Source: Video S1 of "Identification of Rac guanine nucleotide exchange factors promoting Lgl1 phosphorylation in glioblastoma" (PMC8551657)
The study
The authors use CRISPR/Cas9 to knock out PREX1, a Rac guanine nucleotide exchange factor responsive to PI 3-kinase signalling, in glioblastoma cells isolated from patients. They test what it does in phosphorylation of the polarity protein Lgl1, and in cell shape, movement and differentiation state.

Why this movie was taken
It shows the parental PriGO8A cells, with PREX1 intact, as the reference for companion movies of knockout clones. PriGO8A cells are PTEN-null human glioblastoma cells grown as a monolayer on laminin in neural stem cell medium. Single panel, phase contrast, no fluorescent marker, 10x objective, 37 °C and 5% CO2. The methods state one image every 10 min for 90 min; the file seems to hold about 14 distinct images, more than that schedule gives, so the exact duration is unsure. No clock or scale bar is visible in the first and last frames.

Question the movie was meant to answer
What shapes and protrusions do the parental cells have, how do these change over time, and how much do the cells move?

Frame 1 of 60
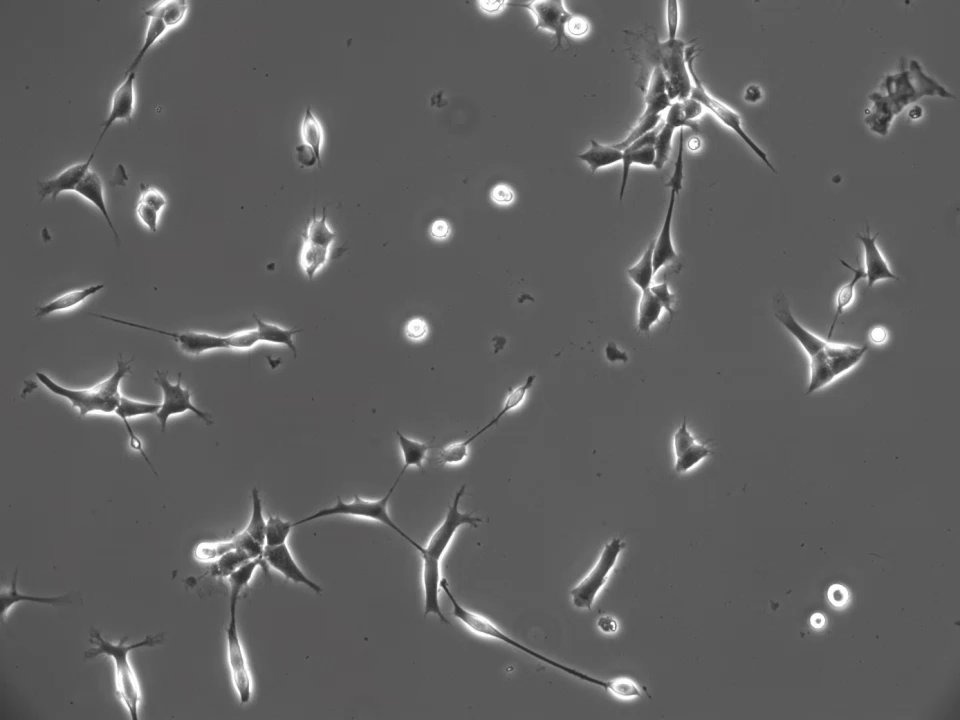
These patient-derived glioblastoma cells crawl on laminin, which they grip through integrins, and Rac-driven actin assembly pushes out their leading edges while myosin contraction pulls in their rears. Because they lack PTEN, PI 3-kinase lipids are not efficiently removed, which should keep PREX1, a lipid-responsive Rac activator, in use. The authors propose that this feeds into phosphorylation of Lgl1, which in other cells takes the protein off the membrane and out of action. PREX1 is intact here, so the movie sets the normal shape and motility against which the knockouts are judged.

At the start the population is sparse and varied. Many cells are spindles with one or two long, thin processes, resembling neural progenitors, while others are polygonal with several short, spiky or splayed protrusions, so some have a clear axis and others are probing in several directions. Many cells touch neighbours in chains and small clusters, some through slender processes, although phase contrast cannot say whether these are junctions, mere contact or the remains of division. The flat, dark cells are well spread; the round, bright ones are weakly attached, and could be mitotic, dying or not yet adhered. A single frame cannot show which protrusions are advancing and which are trailing.

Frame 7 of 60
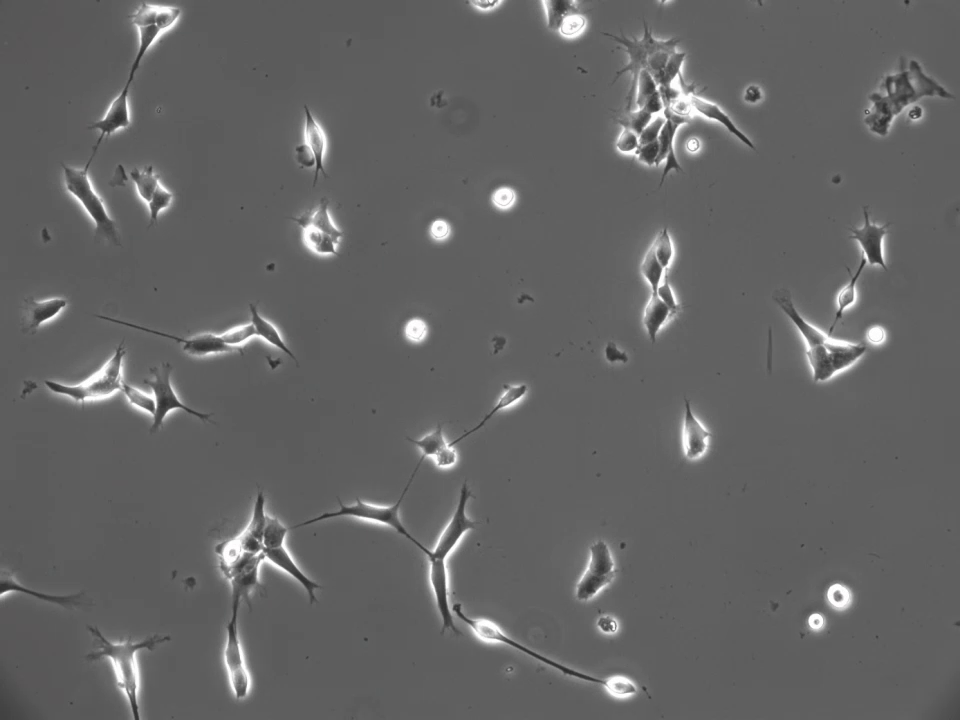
The cells remodel their protrusions much faster than they travel, pulling some in and extending others while most cell bodies stay close to where they were. The large cluster draws in its side arm and packs tighter, keeps one long tapered arm, and spreads its far edge into a spiky front. The long spindle that reached from it toward the smaller group below is gone from that position, leaving a clear gap; whether its cell retracted, let go or joined either group falls between images. This pairing probably reflects local Rac-driven actin growth at one edge and myosin-driven contraction, with adhesion release, at another.

Elsewhere, a lone spindle shortens and spreads a broad edge, and a thin, beaded thread beneath a chain disappears, retracted or detached; its bead is much smaller than a cell body, so it was probably a process or fragment. Two central neighbours come into contact, yet the thin strand to the cell below persists, as do other long processes. Stability therefore varies among protrusions. The isolated round cells barely move, and none has visibly divided.

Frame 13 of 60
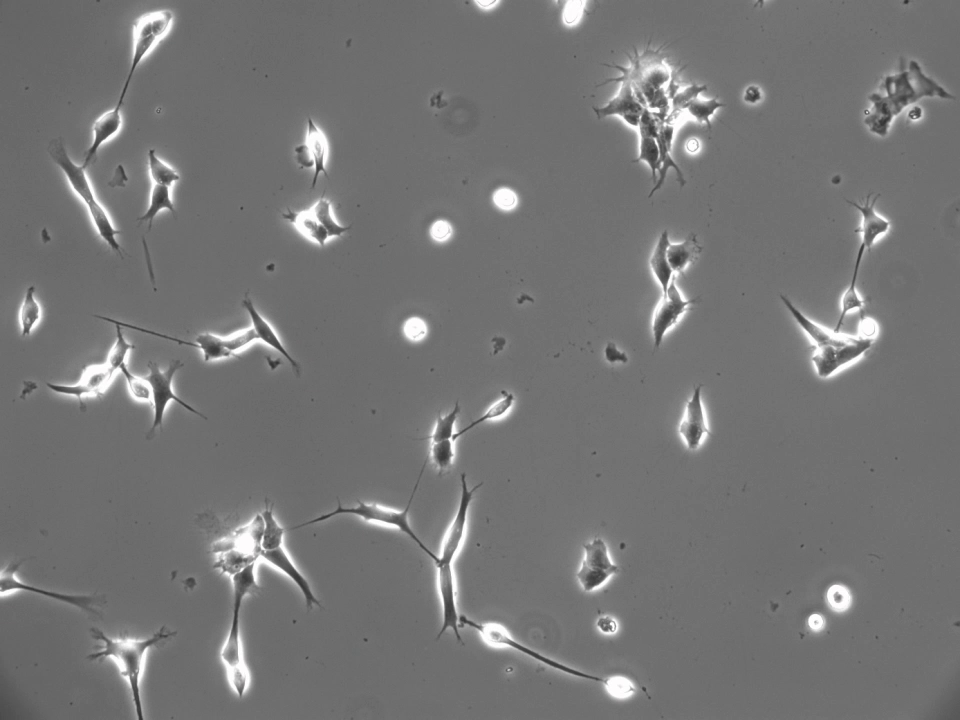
The cells keep switching between a drawn-out and a spread state while most bodies stay in place. In the large cluster, the tapered arm pointing away from the group is gone, and short-spiked cells now splay out around the margin. This is probably contraction and adhesion release, with actin growth restarting at new sites, although the intermediate steps are missing.

Spreading and collapse happen side by side. In the short central column, one narrow cell fans out a broad, ragged edge sideways. In the small pair farther down, a rounded, bright cell flattens and darkens, so it was viable. Meanwhile, the triangular cell beside the round one on the right loses its splayed tip to a thin point.

Contacts also form. In the left-hand chain, one cell reaches up and touches the long process of the neighbouring trio, whose tip stays fixed while its body shifts slightly away, as expected of a firmly anchored process. On the right, the star-shaped cell crawls on behind a spiky front, and the small cell's process lengthens between them. The free round cell there shifts about half its diameter onto the group, where a thread from the small cell reaches it, so it may be towed. Other isolated round cells stay put, and no division is evident.

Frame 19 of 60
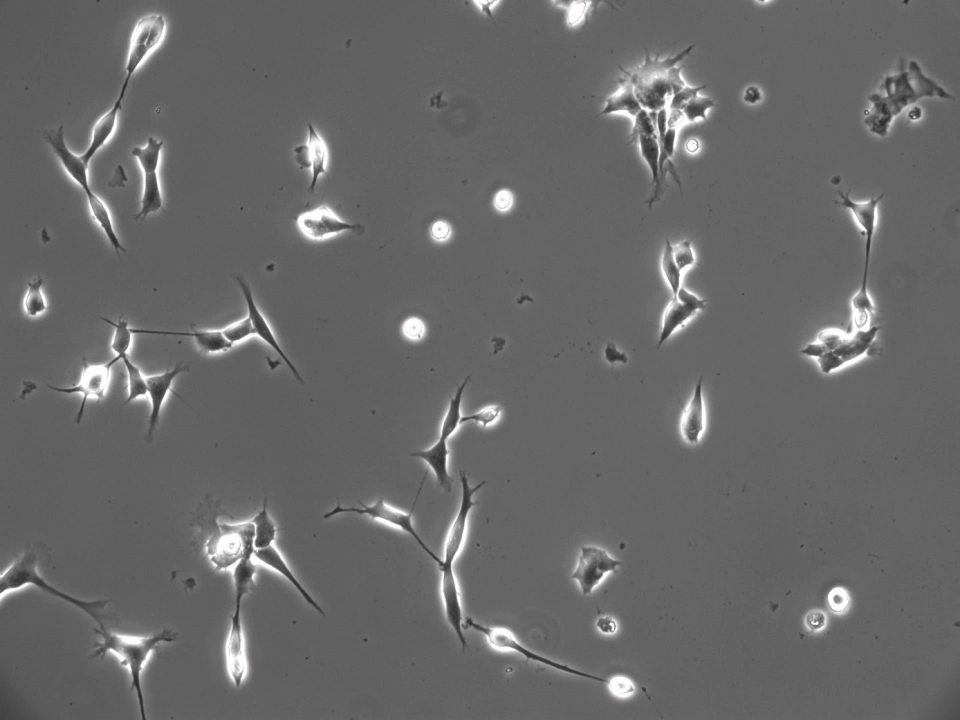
Retraction of long processes now stands out, and cells that lose one often restart short protrusions elsewhere, which keeps their axes unstable. The spindle in the lower middle pulls back the thin arm it held toward the lower-left cluster, leaving a blunt tip, while its other two links hold. In the right-hand group, the long arm is gone and the cells form a compact, spiky mass. Probably myosin pulls in an arm once its adhesions fail, while Rac-driven actin growth resumes at other edges.

The central pair does the reverse, stretching apart and splaying a side point. The ragged fan in the short column collapses, so that spread was transient. The chain cell that had touched the left-hand trio's long process now has its body up against it and bends it at that point, although the process tip stays where it was, so the contact has become a mechanical link.

That cell's neighbour in the chain rounds up strongly but keeps its thin processes. The bright cell in the lower-left cluster was already round and now sits among a thin, ragged spread margin. Either could be mitotic or losing adhesion, and neither has visibly divided.

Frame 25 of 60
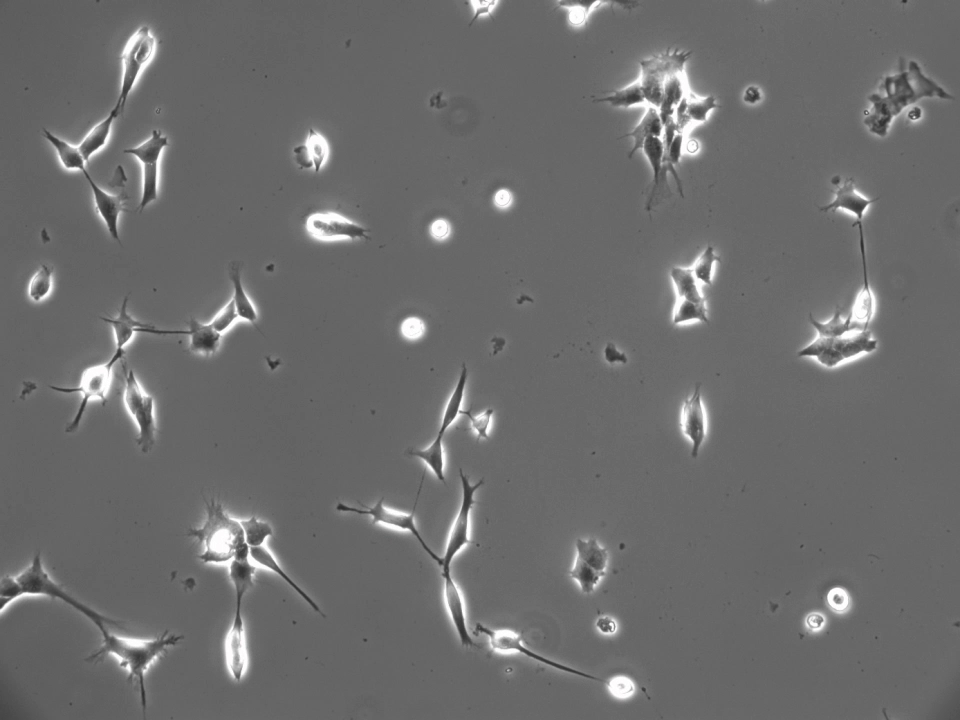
The cells again remodel their ends while mostly keeping their places, and several redirect growth to a different side. The long spindle in the left-hand trio loses nearly all of its lower arm but keeps its upper one, ending up compact and triangular. The teardrop cell right of centre does the opposite, extending a process from its blunt end and becoming bipolar. This probably reflects adhesion failure and myosin contraction at one end, with actin-driven outgrowth at another.

The large cluster's far edge trades long spikes for a short fringe, while its left side pushes an arm outward and a cell below splays. The column right of centre contracts into a compact block. The central pair stays stretched, joined by a narrow neck.

At the lower-left margin, a broad process that has been advancing on a three-armed cell now reaches it, so outgrowth can end in a new link. The link between chain and trio, and the thin central strand, both persist, supporting selective rather than general retraction.

The rounded cell in the lower-left cluster stays bright while the margin around it pushes out longer spikes; neighbours may contribute that margin, so mitosis is not ruled out. Its counterpart in the chain stays round with its processes still attached.

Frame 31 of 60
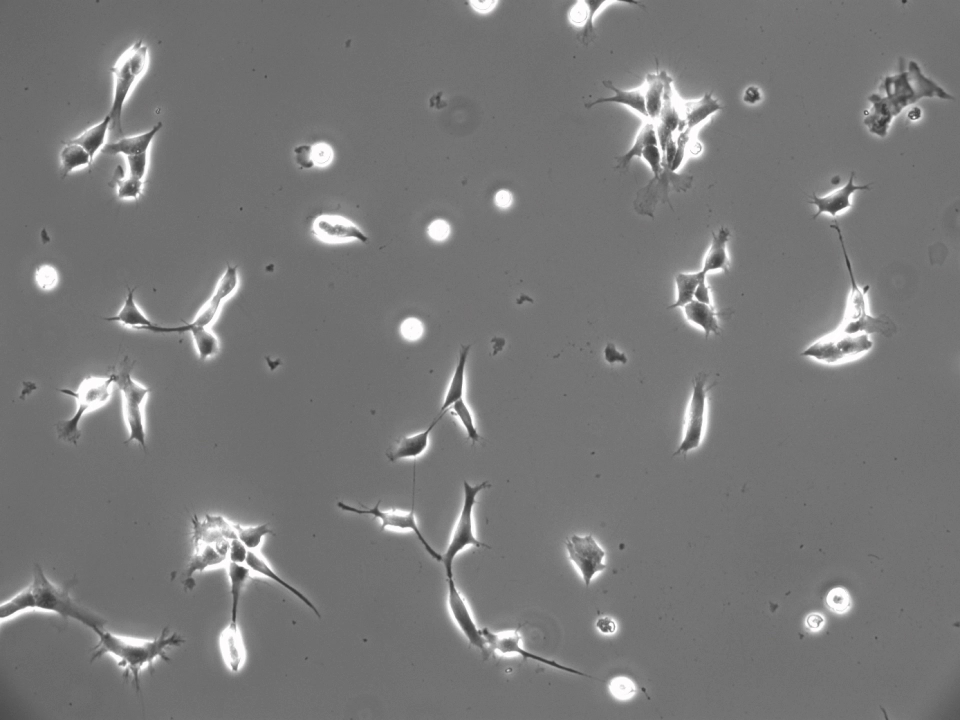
The cells are now swapping contacts, as some long links fail while new ones form. The longest link in the lower centre lets go: its process thins to a tip just short of the bright cell it had reached, and that cell is now a smooth sphere, so its spread form may have depended on the attachment, or it rounded first and released. In the upper-left chain, the lowest cell loses its long arm to its neighbour and ends up compact and spiky against the T-shaped cell beside it. The left-hand chain breaks just above its rounded cell, and the freed upper cell stays with the trio, in effect changing groups. On the right, the long process now ends freely, short of the star-shaped cell.

Probably the weakest adhesions yield to myosin tension while actin-driven growth explores elsewhere: the large cluster fans a broad sheet from its lower end, and the small cell beside the central pair becomes a spindle.

Two isolated cells on the left have become bright spheres, from loss of adhesion or mitotic entry. The bright ball in the lower-left cluster is replaced by flatter cells and a small bright ring, without a clear daughter pair, though overlap could hide one. The thin central strand survives even as the cell above it shifts.

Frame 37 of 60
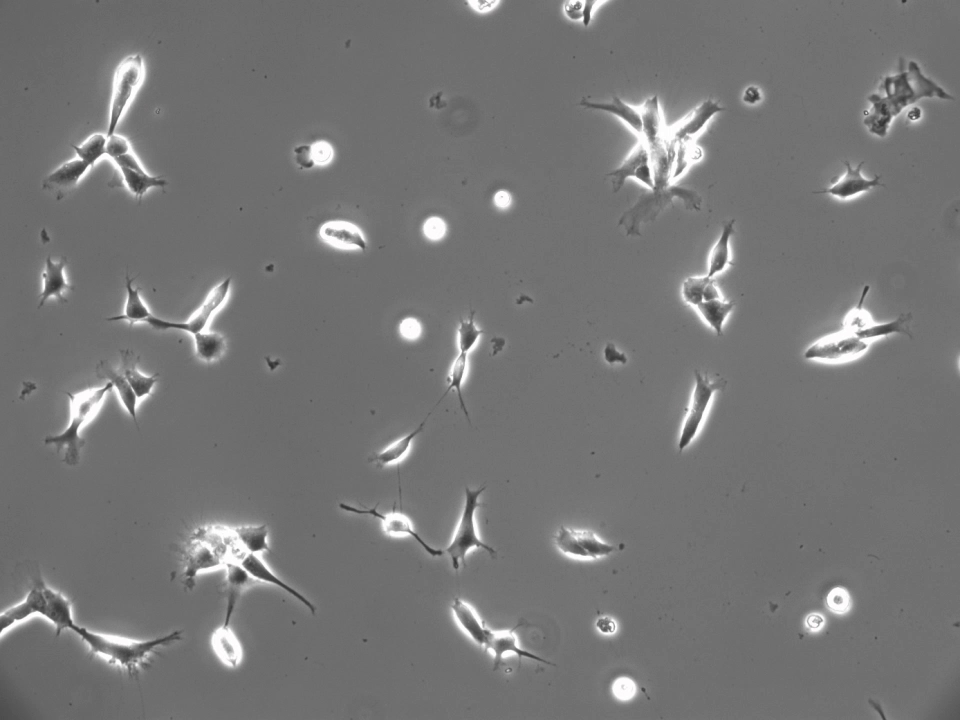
The cells continue to trade attachment for rounding and back again, and one outcome is now clear: an isolated bright sphere on the left has spread into a single spiky cell. It was viable, and with no second daughter seen, its rounding was probably reversible loss of adhesion rather than mitosis.

The large cluster enlarges the sheets at its lower end while its far fringe withdraws, so the whole group shifts roughly half a cell body toward the sheets; two upper cells stay stretched outward. Rac-driven actin growth at the lower front probably combines with contraction at the opposite edge. In the right-hand group the long process retracts to a stub and its cell rounds up, while a neighbour extends an arm sideways. The central chain breaks in two, and the long process freed below it shortens markedly.

The upper cell of the central pair and the small cell that had joined it move off together by about a body length, and the tether to the pair's lower cell stretches and holds. The cell at the lower end of the thin strand rounds its body but keeps both processes with their tips in place. Contraction of the body can thus be separate from process retraction, although mitotic rounding is not excluded.

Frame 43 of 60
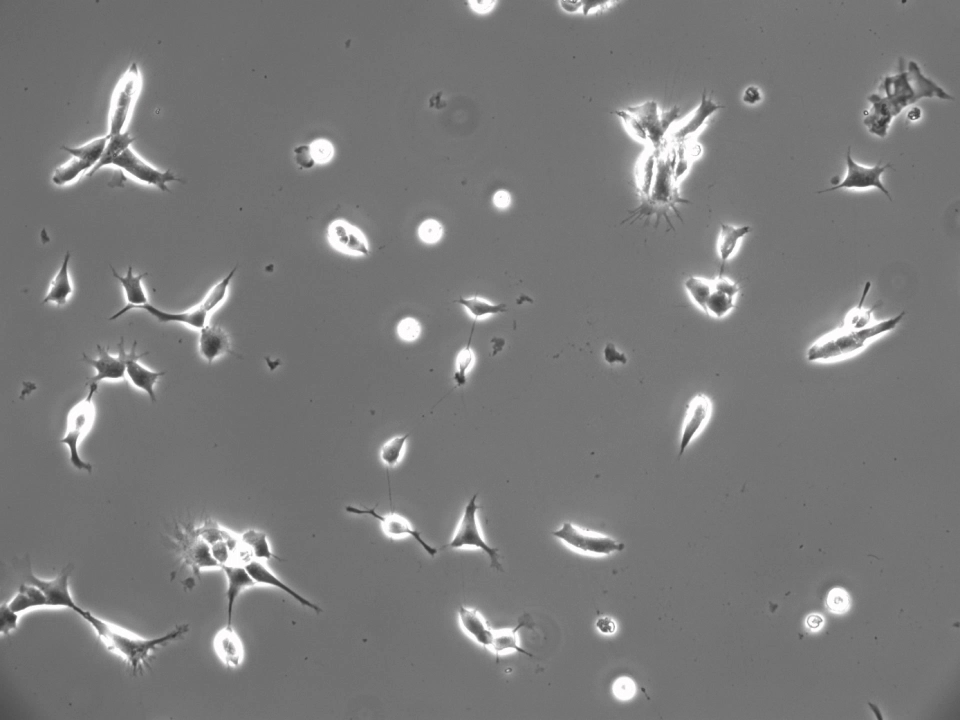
The cells now collapse several broad sheets, showing that such fronts are short-lived even where a group advances. The large upper cluster replaces the fans at its lower end with a fringe of spikes and pulls in its outstretched upper-left arm, yet its body edges a little farther into the ground the fans had covered. The small cells beside the left-hand bright cell likewise trade a thin fan for discrete spikes. Rac-driven branched actin has probably waned there; the spikes could be filopodia or retraction fibres still anchored to laminin. The lone spindle on the right withdraws its spread end and rounds up there, while its opposite, pointed tip stays put.

In the centre, the stretched tether is now only a faint, incomplete strand as the cells at its ends contract, so it is failing; the thin strand below still holds. The two upper cells, which had been touching, now pull apart with a fresh thin strand between them, showing one way such strands arise.

The star-shaped cell on the right spreads instead, so retraction is not universal. The upper oval body again shows two compartments; it was made of more than one cell at the outset, so this is better read as neighbours re-emerging than as division.

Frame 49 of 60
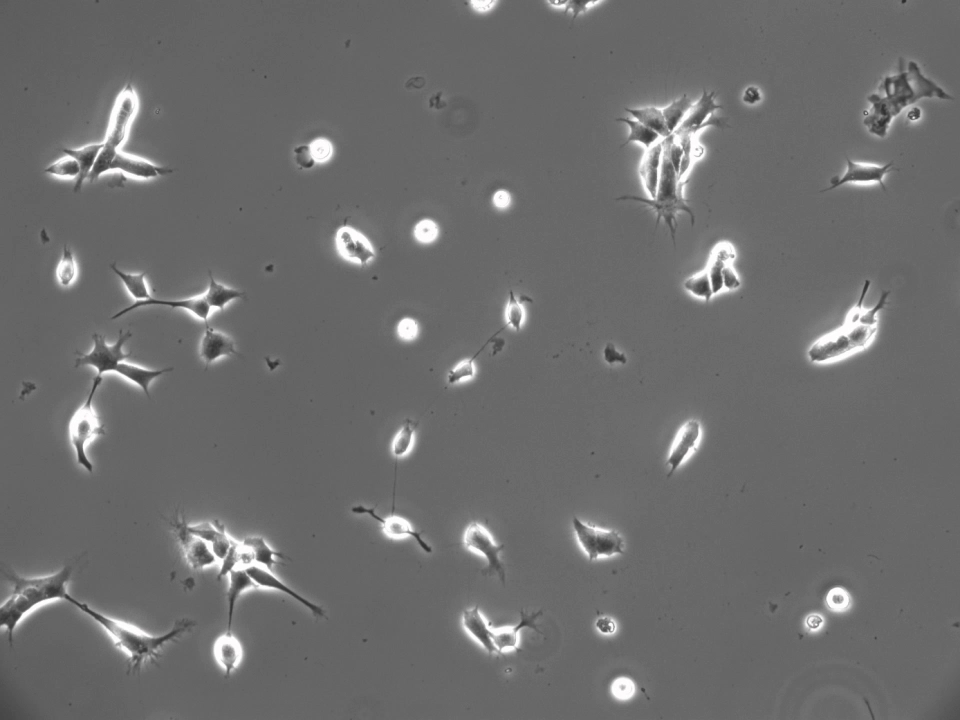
The cells now show that links between them can have different fates under tension, and that some bodies do move. On the right, the small cell joined to a group by a short process is drawn in as a bright, rounded body packed against its neighbours, so shortening of a link, probably by myosin, may have pulled it in. The two upper central cells instead pivot apart, yet the strand between them lengthens and holds. Below them, no continuous tether is now visible, supporting its failure; the lower thin strand survives as its upper cell edges away.

The lone right-hand spindle shifts toward its formerly pointed end, which blunts and may be a new front. The triangular cell beside the thin strand rounds up with only a tail, while its spindle neighbour broadens. The large cluster re-spreads its upper edge and swaps its lower fringe for fewer, stouter spikes, as expected if adhesion and Rac activity rebuild locally. The upper oval body keeps its two compartments, in keeping with two overlapping cells rather than division.

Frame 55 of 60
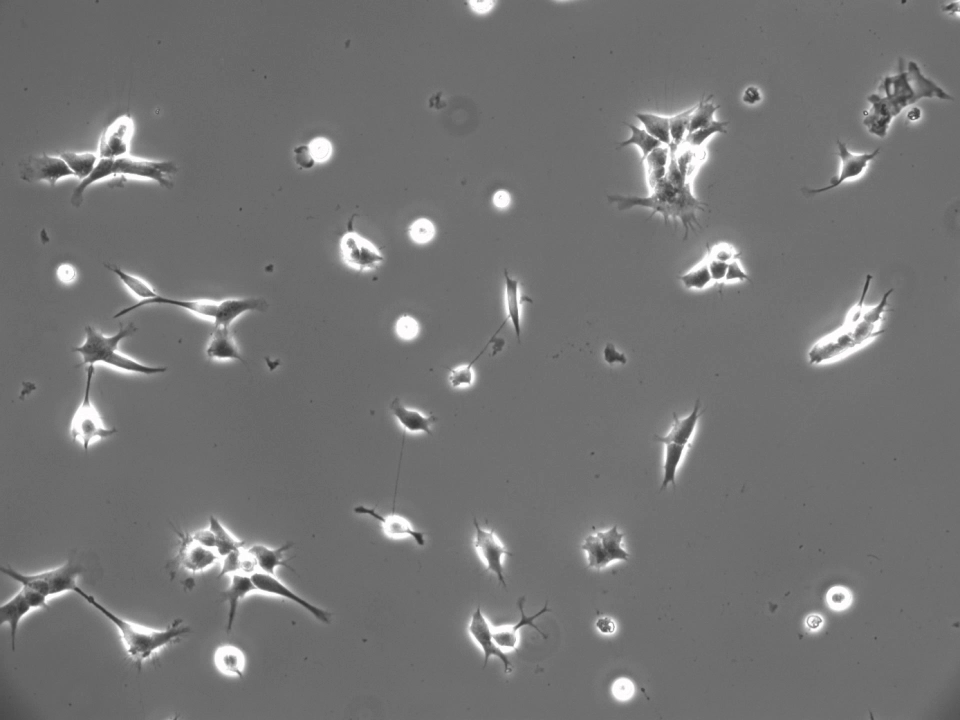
The cells are mostly re-spreading, and the same rounded bodies can regain an axis. The upper cell of the thin-strand pair flattens from an upright oval into a two-ended form and shifts away, yet the strand lengthens by about half and holds. The uppermost central cell likewise becomes a slender spindle while its partner stays compact. In the upper-left chain, the tall cell shortens as its left and right neighbours push out broad, ragged fronts, and the large cluster rebuilds the sheet at its lower end. This is probably renewed Rac-driven actin growth on fresh laminin adhesions.

Other cells contract: the isolated cell on the left that had rounded and re-spread becomes a bright sphere again, which favours adhesion cycling over mitosis. The round cell below the lower-left cluster loses its link to the arm above it, so that connection could fail too.

The right-hand "lone spindle" now flattens with processes at both ends and a boundary across its middle. Two abutting cells were distinguishable there at the start, so it is probably the same pair rather than a new division.

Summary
PriGO8A cells probably crawl by balancing Rac-driven actin protrusion, integrin grip on laminin and myosin contraction. They began (frame 1) as spindles, polygonal cells, chains and clusters. The file holds ten distinct images, which at the stated 10 min apart span 90 min; no clock confirms this.

By frame 13 (about 20 min), the large cluster had lost its long arms and splayed short spikes. By frame 31 (about 50 min), cells were exchanging contacts: long links failed, including the longest one in the lower centre, whose end cell became a lasting sphere, and the cluster spread a sheet. By frame 43 (about 70 min), that sheet had collapsed to spikes while an isolated sphere had respread. By frame 55 (about 90 min), many cells were spreading again, and the upper-left chain had condensed into a compact group.

Protrusions therefore turned over repeatedly, although a few links and tips persisted. Several isolated spheres stayed inert, but one was drawn onto the right-hand group. No division was confirmed.

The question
The movie answers this largely. Shapes are clear: parental cells range from one- or two-ended spindles to multipolar spiky cells, broad fans and spheres (frames 1, 13, 31). Change is also clear: fans, spikes and long processes form and collapse within one or two images, so within about 10 to 20 min, and an axis can be lost and regained (frames 31, 43, 55).

Movement is uneven. Many bodies stay near their starting places. The large cluster shifts about one cell body toward its lower sheet, mostly between frames 25 and 43. The star-shaped cell on the right travels about three body lengths, and the uppermost central cells move at least as far (frames 1 to 55). Speeds in micrometres need a scale, and coarse sampling blurs some identities. Knocking down PREX1 slowed PriGO8A cells in earlier work (PMC5352422), but its role here requires the knockout movies.

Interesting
A thin, straight strand between two lower central cells holds throughout, changing little from frame 7 to 43 and then nearly doubling by frame 55 as they separate. A similar strand appears when two touching cells pull apart (frames 37, 43), a known route to nanotubes (PMC7226329). It could be a retraction fibre, a tumour microtube or a division remnant. I am confident it persists but unsure what it is. Membrane, actin and tubulin labelling, dye transfer and laser cutting would test this.

The lower cell on that strand rounds its body while its two process tips stay fixed at first (frames 31, 37) and draw in only slowly later (frame 55). Body contraction may be separable from tip adhesion, as in migrating neural progenitors, or this could be mitotic rounding. I am fairly sure of the pattern, not its cause. A chromatin reporter, paxillin imaging and myosin inhibition would separate these.

The upper-left chain condenses into a cluster, and the column right of centre also compacts (frames 1, 31, 55). Cells may pull one another together through adhesive contacts, but chance crawling is possible; confidence is moderate. Tracking, traction-force imaging and N-cadherin blocking would test it.

